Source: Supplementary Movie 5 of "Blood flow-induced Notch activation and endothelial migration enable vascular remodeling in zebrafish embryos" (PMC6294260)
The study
The authors examine how blood flow affects endothelial cells while vessels between the somites of zebrafish embryos remodel into arteries and veins, and use cultured human endothelial cells in microfluidic chambers to test responses to controlled flow.

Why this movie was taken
It is part of the in vitro tests. Confluent human umbilical vein endothelial cells (HUVECs) in a microfluidic channel are exposed to flow from left to right at a shear stress of 7.2 dyn/cm2. Left panel: inverted-grayscale fluorescence of GFP-α-tubulin (dark is signal), in which the microtubule organizing center and nucleus were tracked; arrows show each cell's polarization direction and their color its angle, red being 90°, defined as against the flow. Right panel: transmitted-light view of cells, also with colored arrowheads; the available legend is cut off, so their exact meaning, probably migration direction, and that of the dials are unsure. Printed clock 10 to 300 min after flow onset, about 10 min per frame. A scale bar is drawn in the left panel, length not given.

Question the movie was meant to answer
Do the planar polarization and movement of HUVECs change during exposure to flow, and if so, when and in which direction?

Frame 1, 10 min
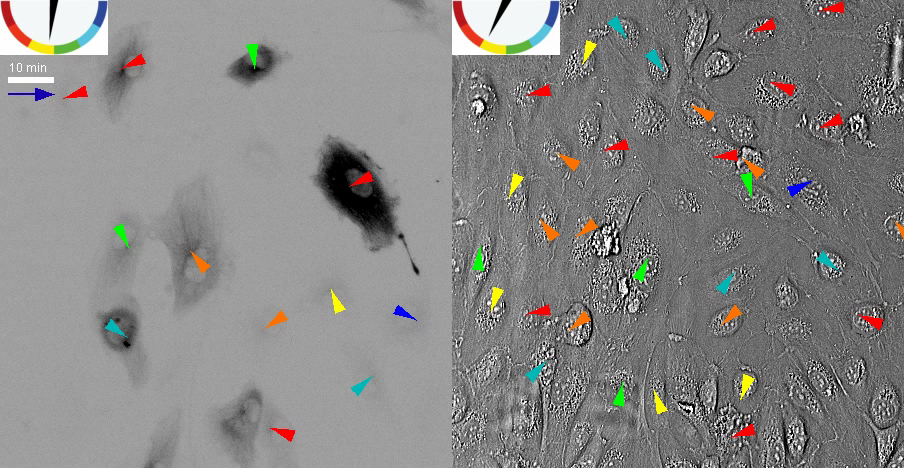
These HUVECs form a confluent monolayer, a stand-in for a vessel lining, whose cells can slide past one another while keeping their junctions. Each cell has a front-rear axis, read here from the microtubule organizing center (MTOC) relative to the nucleus. GFP-α-tubulin marks the microtubules that radiate from the MTOC and is excluded from the nucleus, which shows as a pale oval. From other work, endothelial cells sense shear through junctional complexes, membrane channels and the cytoskeleton, and many then orient and migrate against flow. The experiment asks whether 7.2 dyn/cm2 imposes such a shared direction, and how quickly.

Ten minutes into flow, the cells share no clear axis. Among the tracked tubulin cells, several already hold the MTOC upstream of the nucleus, including the strongly expressing one, but others point across the flow or downstream. The arrowheads in the transmitted-light layer, probably migration headings, are also mixed, though many point upstream. That could be an early response or chance; without a pre-flow frame it cannot be decided. Many cells lie oblique or crosswise to flow, so shape has not aligned either. The strongly expressing cell trails a thin, bulb-tipped process, probably a retracting tail, suggesting that it is motile.

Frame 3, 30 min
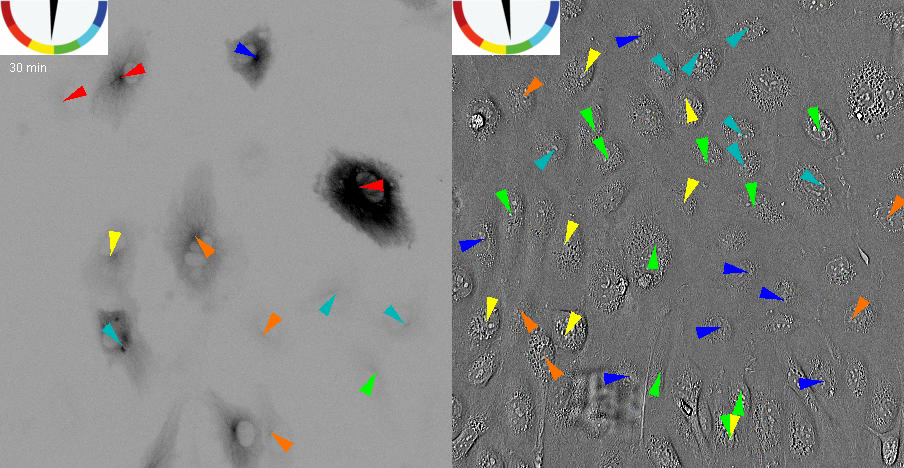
After half an hour of shear, the monolayer still has no common upstream axis, and movement has turned away from upstream. In the transmitted-light layer, many arrowheads still point upstream at 20 min, but by 30 min the strongly upstream ones are gone and most point across or with the flow. The arrowheads follow each cell's own displacement over about ten minutes, so the earlier upstream lean was not yet a stable response. Cells shift in different directions with no common step, which argues against stage drift, although passive displacement of some cells by flow remains possible.

The tubulin cells change individually. In the upper cell, the MTOC passes from beside the nucleus to its downstream side, while the strongly expressing cell keeps its MTOC upstream. Nucleus and MTOC are therefore repositioned within minutes, probably by microtubule motors and actin forces, before flow has set a shared direction.

The strong cell's bulb-tipped tail shortens, then disappears. This supports retraction, though the tip may have pinched off, and the cell body is now more compact.

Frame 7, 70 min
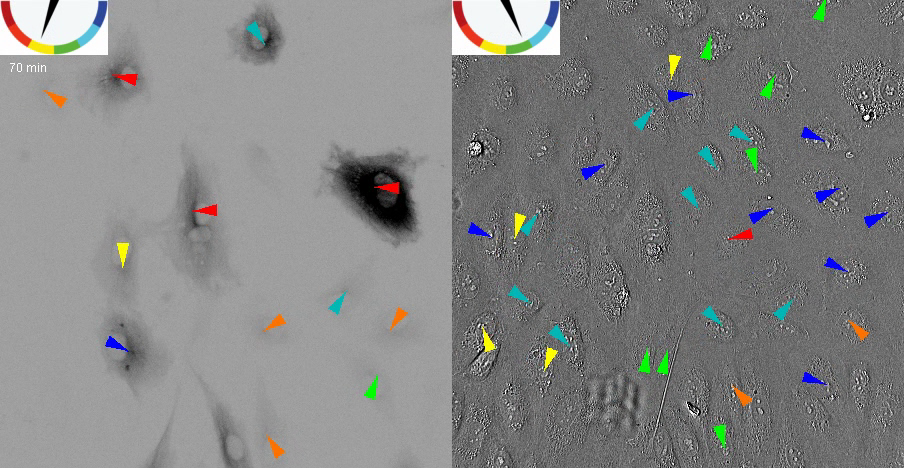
By 70 min, front-rear polarity and movement are pulling apart: MTOC position begins to lean upstream in some cells, while most transmitted-light headings now point downstream. The dials agree, swinging in opposite directions. Both layers show the same cells, so the split exists within single cells: the strongly expressing cell keeps its MTOC upstream while its own heading points downstream.

Polarity turns cell by cell. One faint cell rotates stepwise from a downstream axis, through crosswise, to oblique upstream in 40 minutes, and the central cell's MTOC comes to point directly against flow as the cell lengthens across it. The topmost cell and one lower cell stay downstream-polarized, so the response is partial.

The strong cell's nucleus and MTOC slide downstream together, by less than half a nuclear length, while ragged protrusions spread along its flank. Neighbouring cells do not share this shift, which argues against stage drift. An upstream MTOC therefore does not yet dictate travel. Other HUVEC work at this shear proposes that flow drag pushes the nucleus downstream of the MTOC (PMC3798183). Here the spacing between them barely changes, so the whole cell is displaced and its polarity was not produced by nuclear drag in this interval.

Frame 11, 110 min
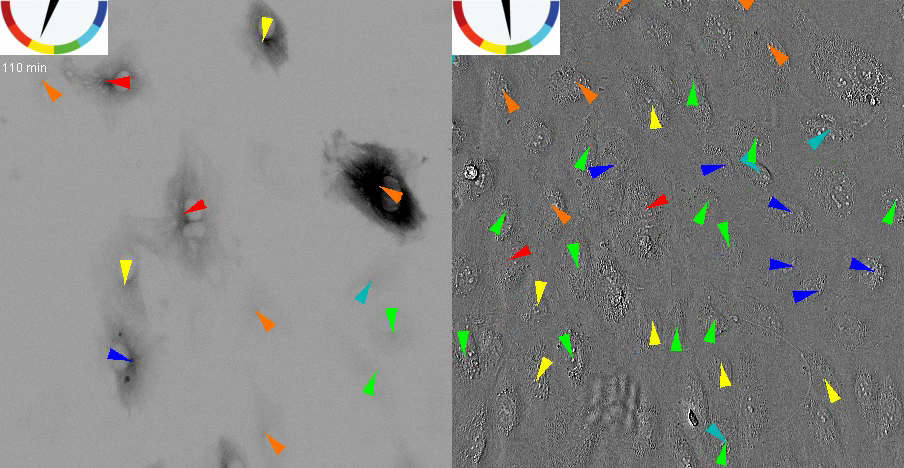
By 110 min the downstream drift of the monolayer is fading. The upstream lean in MTOC position has held but not grown, so the gap between polarity and movement is narrowing because movement is changing. Fewer transmitted-light arrowheads point downstream, and more point across or obliquely against flow, a gradual change that their dial matches. The central tubulin cell, seen in both layers, is headed upstream from 80 min onward and creeps slightly upstream past a stationary neighbour, with its MTOC already on that side. The strongly expressing cell, equally polarized, still heads downstream, and most other headings waver.

Polarity remains plastic. The topmost tubulin cell elongates across flow while its MTOC swings from downstream to crosswise, tipping slightly upstream. One faint cell turns the opposite way, and the lower cell stays downstream-polarized. The upper-left cell extends microtubules upstream from its MTOC, and the central cell spreads on its upstream flank. Protrusion may therefore be starting to follow MTOC position, probably as microtubules support growth of that side. The strongly expressing cell's downstream shift has slowed.

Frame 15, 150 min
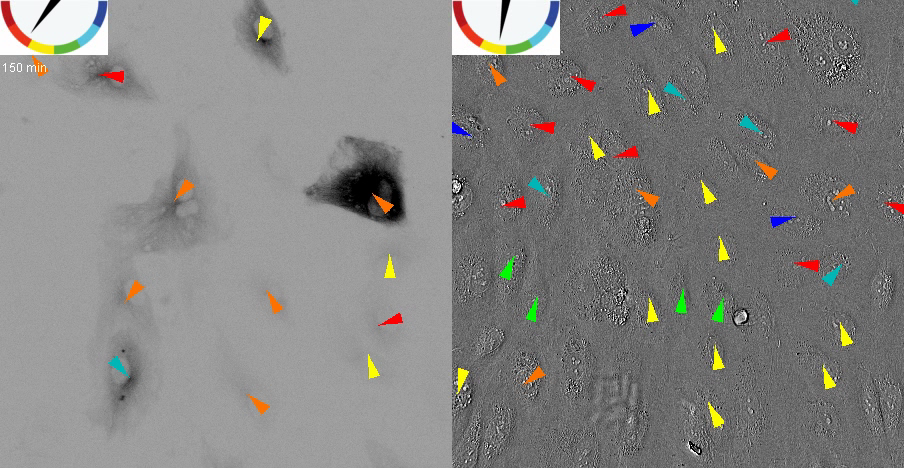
By 150 min the monolayer's movement has stopped running against its polarity. The upstream lean in MTOC position has grown again, and headings, averaged by their dial, have passed from slightly downstream through crosswise to barely upstream. Downstream headings thin out gradually, but strongly upstream ones multiply only in the last 10 minutes, so that jump could be transient.

Polarity still spreads cell by cell. One faint cell's axis swings from crosswise to strongly upstream, and its neighbours turn less far. The lower cell remains downstream-polarized.

The strongly expressing cell, whose MTOC stayed upstream while it slid downstream, now reverses: its heading flips upstream from 130 min, it extends a tapered tip upstream, its downstream edge draws in, and its nucleus shifts slightly upstream. The central cell exchanges its crosswise spindle for a broad fan on its MTOC side. Polarity therefore seems to precede directed movement in these cells, probably by biasing protrusion at the front and contraction at the rear, though order alone does not show cause.

Below the central cell, another cell thickens by 130 min, pinches into two parts across the flow at 140 min and lies flat again by 150 min, probably a mitosis.

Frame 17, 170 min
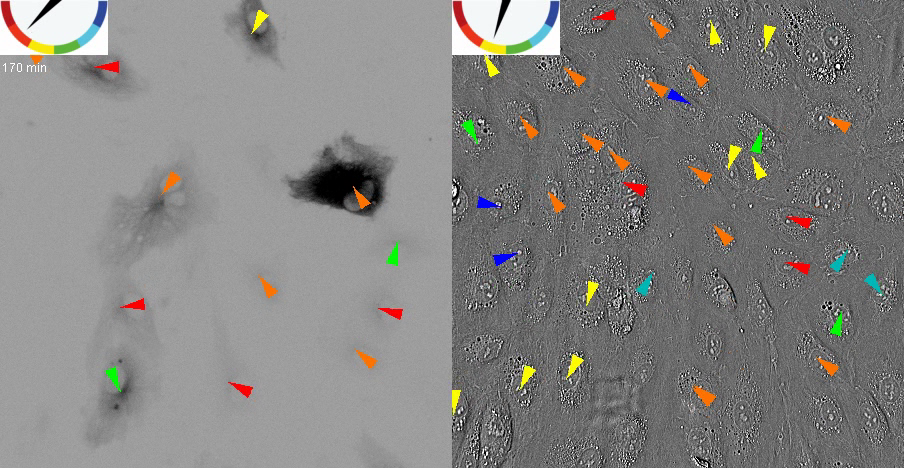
The strong cell and the central cell now move bodily upstream, in the direction their MTOCs already pointed. The strong cell advances its frayed leading tip, its nuclear region follows farther than in the previous interval, and its trailing edge draws forward. Nearby faint cells do not share this displacement, so stage drift alone cannot explain it. The central cell withdraws its crosswise spike as its microtubule-filled fan spreads upstream, and its nuclear region follows. This coordination probably reflects protrusion at the MTOC side coupled to actomyosin contraction behind it.

Polarity deepens modestly across the layer. Several faint cells turn further upstream, and the long-resistant lower cell swings from oblique downstream to nearly crosswise; one cell below the strong cell tips slightly the other way. In the transmitted-light layer, the average heading leans a little further upstream as oblique-upstream headings become common, though a few cells still point downstream. A sharper focus at 170 min may affect individual headings, but the average had already tilted by 160 min.

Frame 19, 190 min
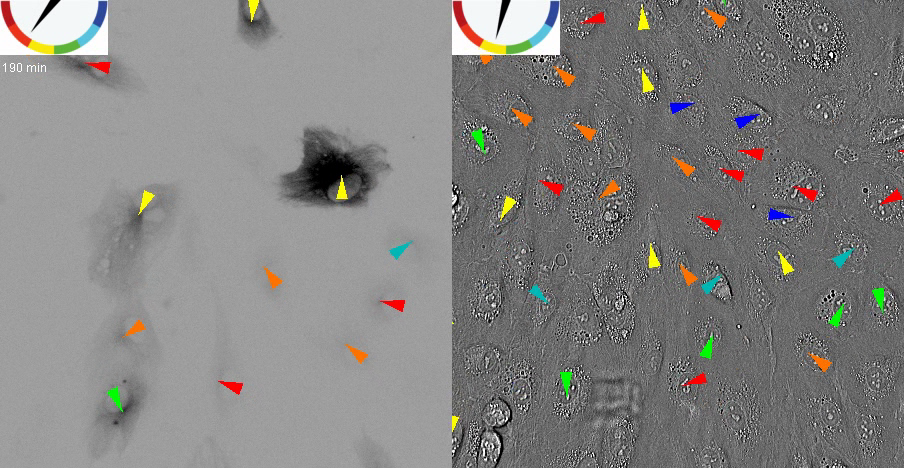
The monolayer keeps moving upstream on average, but polarity no longer deepens: the tubulin dial eases slightly back and the heading dial barely changes. Strongly upstream headings become more common, yet downstream ones persist, so coordination remains partial.

The strong cell and the central cell continue upstream while their axes turn more crosswise. In the strong cell, the nucleus advances farther than the MTOC, ending almost directly beside it, as frayed protrusions persist on the trailing flank. This is probably the nucleus catching up during translocation, pulled by actomyosin or microtubule motors, rather than lost guidance. So MTOC angle can dip during effective migration. Among the faint cells, the one just downstream of the strong cell turns farther downstream and moves that way, so in this cell too, travel matches MTOC side, but with the opposite sign. The lower cell holds the partial turn it had reached, still short of crosswise.

In the transmitted-light layer, a cell near the lower upstream corner rounds up and becomes two rounded neighbours, a mitosis with the daughters separating mainly across the flow. Division evidently continues under shear.

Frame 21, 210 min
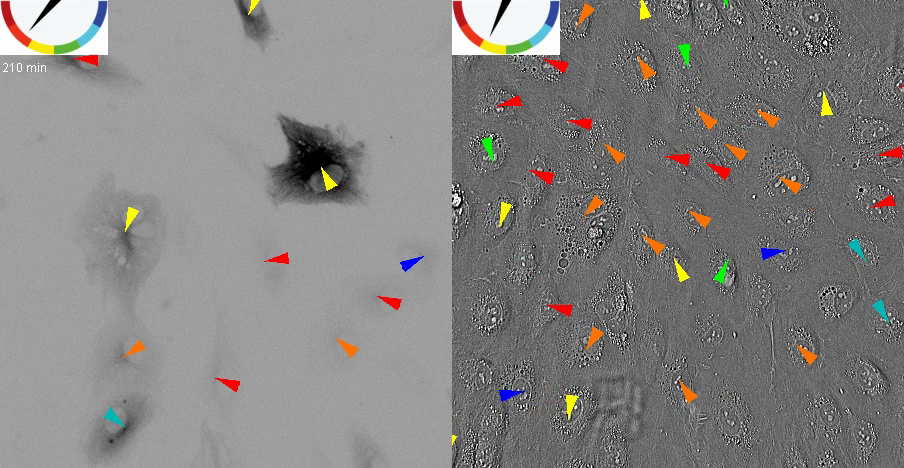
The monolayer's upstream behaviour persists, but it is now carried by some cells rather than shared by all. The MTOC average is almost unchanged, while the average heading dips toward crosswise at 200 min and then tilts further upstream by 210 min. That rebound is as fast as earlier flicker, so it is not clearly a new stage, although a group of neighbouring cells in the transmitted-light layer points steadily upstream or obliquely so.

The strong cell keeps translocating: its nucleus and MTOC advance upstream together as its trailing flank draws in and smooths. Its MTOC axis turns obliquely upstream again, supporting the idea that the earlier crosswise dip was a passing phase of nuclear movement. The central cell instead broadens, with microtubules radiating around a more central MTOC; it creeps obliquely upstream with its axis still nearly crosswise.

Resistance also hardens: the lower cell loses its partial turn and swings back toward downstream, and the cell downstream of the strong cell turns farther downstream while its body keeps moving that way. Another faint cell turns fully upstream. The two daughters lie flat again by 200 min, still side by side, so they respread into the sheet within about ten minutes of separating.

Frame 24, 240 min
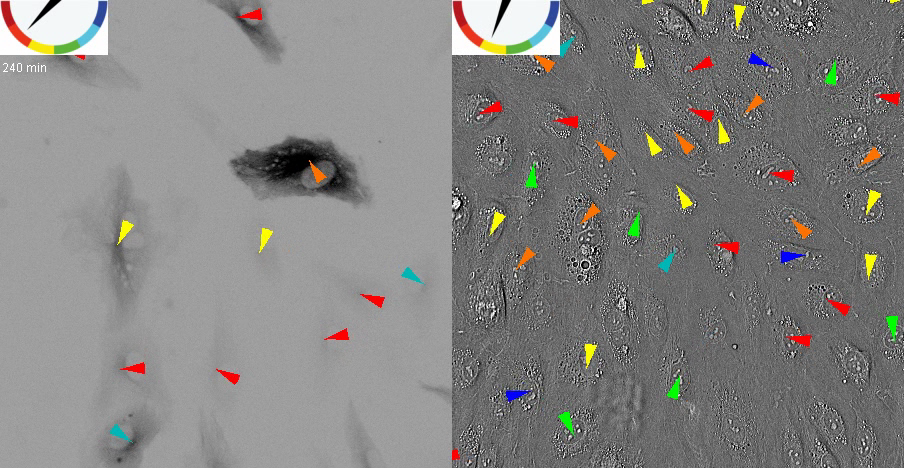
The population's upstream lean has reached a plateau, while individual cells keep turning beneath it. The average MTOC position barely changes and the average heading, if anything, eases slightly toward crosswise, because opposing turns cancel out. The topmost tubulin cell's MTOC swings from crosswise to directly upstream, and several faint cells turn further upstream. The faint cell just below the strong cell goes the other way, to nearly crosswise, and the lower cell still resists.

The strong cell loses its crosswise spike, pushes a broad lobe upstream and stretches along the flow. Its leading edge advances about three times as far as its nucleus and MTOC, which move upstream almost together, so its axis hardly changes. With the rear still in place, this looks like the protrusive phase of a migration cycle, probably microtubule-supported actin growth outpacing rear contraction. The central cell instead narrows into a crosswise spindle with a faint upstream veil, yet its nucleus and MTOC creep obliquely upstream. Alignment of cell shape therefore remains separable from polarity.

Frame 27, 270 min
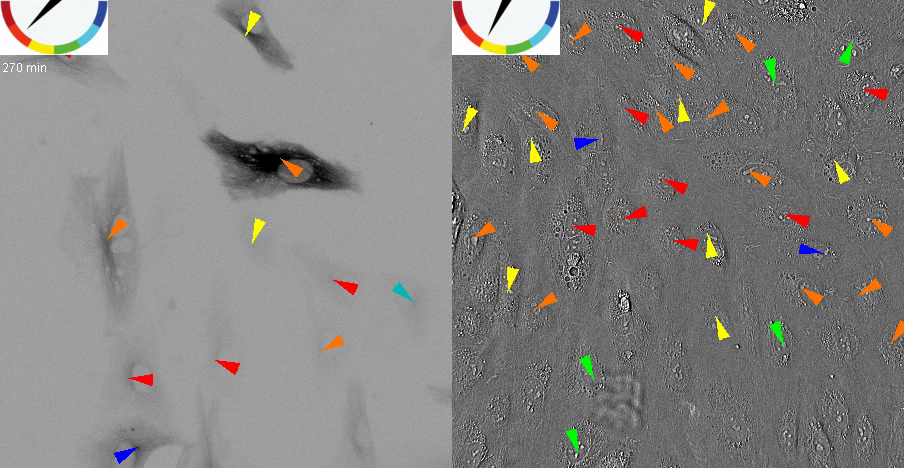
The monolayer remains on its upstream plateau: average polarity hardly changes and average heading tilts only slightly further upstream. In the transmitted-light layer, the central tubulin cell, recognisable by its vacuoles, creeps upstream while a cell farther downstream moves steadily with the flow. These opposite paths argue against drift and suggest that cells still slide past one another within the sheet. The downstream-polarized cell behind the strong cell now creeps slightly upstream without turning its MTOC, so polarity and travel can separate in either direction.

The strong cell now translocates. Its tip extends upstream, its nucleus follows and its rear draws in, supporting the earlier reading of a protrusive phase. The MTOC advances at least as far as the nucleus and stays ahead, so nuclear movement need not cost polarity. Actomyosin contraction at the rear, coupled to MTOC-side protrusion, would explain this. The central cell's axis tips further upstream as its microtubule-filled veil spreads that way and its nucleus follows.

Polarity remains reversible: the topmost cell's axis returns to nearly crosswise, while the resistant lower cell turns almost directly downstream at 260 min and has begun to swing back by 270 min. At the edge of the field, another cell rounds up at 250-260 min and is flat again at 270 min, probably a further mitosis, though its daughters are not resolved.

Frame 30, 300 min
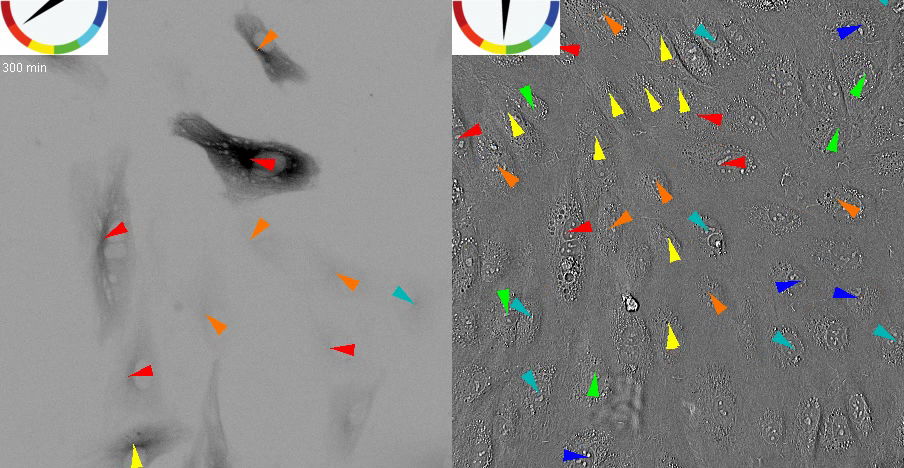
After five hours, upstream polarity and movement separate again: average MTOC position leans further upstream, while average heading drifts back to crosswise, mostly over the last 20 minutes. In the transmitted-light layer, downstream headings multiply and several neighbours point mainly across the flow, so directed movement weakens. Some tubulin cells with the MTOC firmly upstream now head downstream, so this is not caused by lost polarity. The movie ends too soon to tell whether it lasts.

The lower cell, long resistant, finally yields: its MTOC axis rotates stepwise from downstream through crosswise to slightly upstream, even as its body heads downstream. Such gradual turning suggests continued MTOC-nucleus repositioning rather than a one-time switch. The topmost cell's axis tips upstream again, yet its body also shifts slightly downstream, so polarity still does not dictate travel.

The strong cell shows the two coupled: tip, MTOC, nucleus and rear all advance upstream, its axis now almost directly against flow, probably through frontal protrusion and actomyosin contraction behind. The central cell's axis also turns further upstream, but it barely advances and stays a crosswise spindle. Over this movie, upstream polarity grows progressively under shear, as reported for other confluent HUVECs at this shear stress (PMC3798183), while collective migration follows later and less reliably.

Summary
HUVECs in a confluent sheet carry a front-rear axis, read here as MTOC position relative to the nucleus, and migrate while neighbours slide past. Under shear this axis turns upstream gradually, cell by cell. At 10-30 min tubulin cells have no common axis. By 70 min average polarity leans upstream while most headings point downstream; the strongly expressing cell slides downstream as a whole, nucleus and MTOC together, with its MTOC upstream. By 110 min that drift fades, and by 150 min the average heading is barely upstream and polarity has grown further.

At 150-170 min the strong cell, already reversing, moves bodily upstream. It then alternates frontal protrusion with nuclear and rear advance, probably through microtubule-supported protrusion and actomyosin contraction. From 190 to 270 min polarity changes little on average while individual cells turn both ways, and cells still divide. At 300 min polarity is at its most upstream, but average heading has returned to crosswise.

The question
The movie answers partly. Polarity changes toward upstream: the tubulin dial reads about 6° at 10 min, 21° at 110 min, 45° at 170 and 240 min, and 57° at 300 min, where 0° is crosswise and 90° directly upstream. Movement is less consistent. The heading dial leans upstream at first (27°), turns downstream by 70 min (-26°), leans upstream from about 150 min (9°) to 270 min (29°) and ends near crosswise (3°). The strong cell clearly migrates against flow between 150 and 300 min.

The two panels show the same field, and the transmitted-light arrowheads follow each cell's own displacement. Flow as the cause is not shown here, because this movie has no pre-flow or static control. The study's companion movie helps: HUVECs at 0.23 dyn/cm2 show no sustained net movement along the flow, while at 14.5 dyn/cm2 the sheet moves increasingly upstream over the first four to five hours. Only about a dozen tubulin cells are tracked.

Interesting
First, the strong cell's MTOC points upstream for about two hours while its heading is downstream, before migration begins. Over the whole movie, polarity and travel do agree: among eleven tubulin cells followed for most of it, mean MTOC angle and net displacement along the flow correlate (r about 0.8), and a persistently downstream-polarized cell ends downstream. At any one moment the match is weak (r about 0.2). Polarity may need a second step, such as front adhesion or rear contractility, to produce travel. I am confident of the sequence in the strong cell, less so in general with so few cells. Imaging MTOC, nucleus and focal adhesions with timed myosin inhibition would test it.

Second, the central cell repeatedly forms a crosswise spindle (110, 240 and 300 min) while its MTOC leans upstream. In other endothelial monolayers polarity is set in about 2-4 h and shape alignment takes 6-8 h, and upstream polarity accompanies alignment either along or across the flow (PMC9165505). Shape may therefore simply lag, or be controlled separately. I am fairly confident for this cell; longer recordings measuring both in many cells would distinguish these.

Third, the lower cell stays mostly downstream-polarized until nearly 300 min, while others turn early and some turn back. Cells may differ in shear sensing, or neighbours may constrain them. The variation is visible, its cause a guess. Junction labelling, sparse versus confluent cultures and a no-flow control would help.

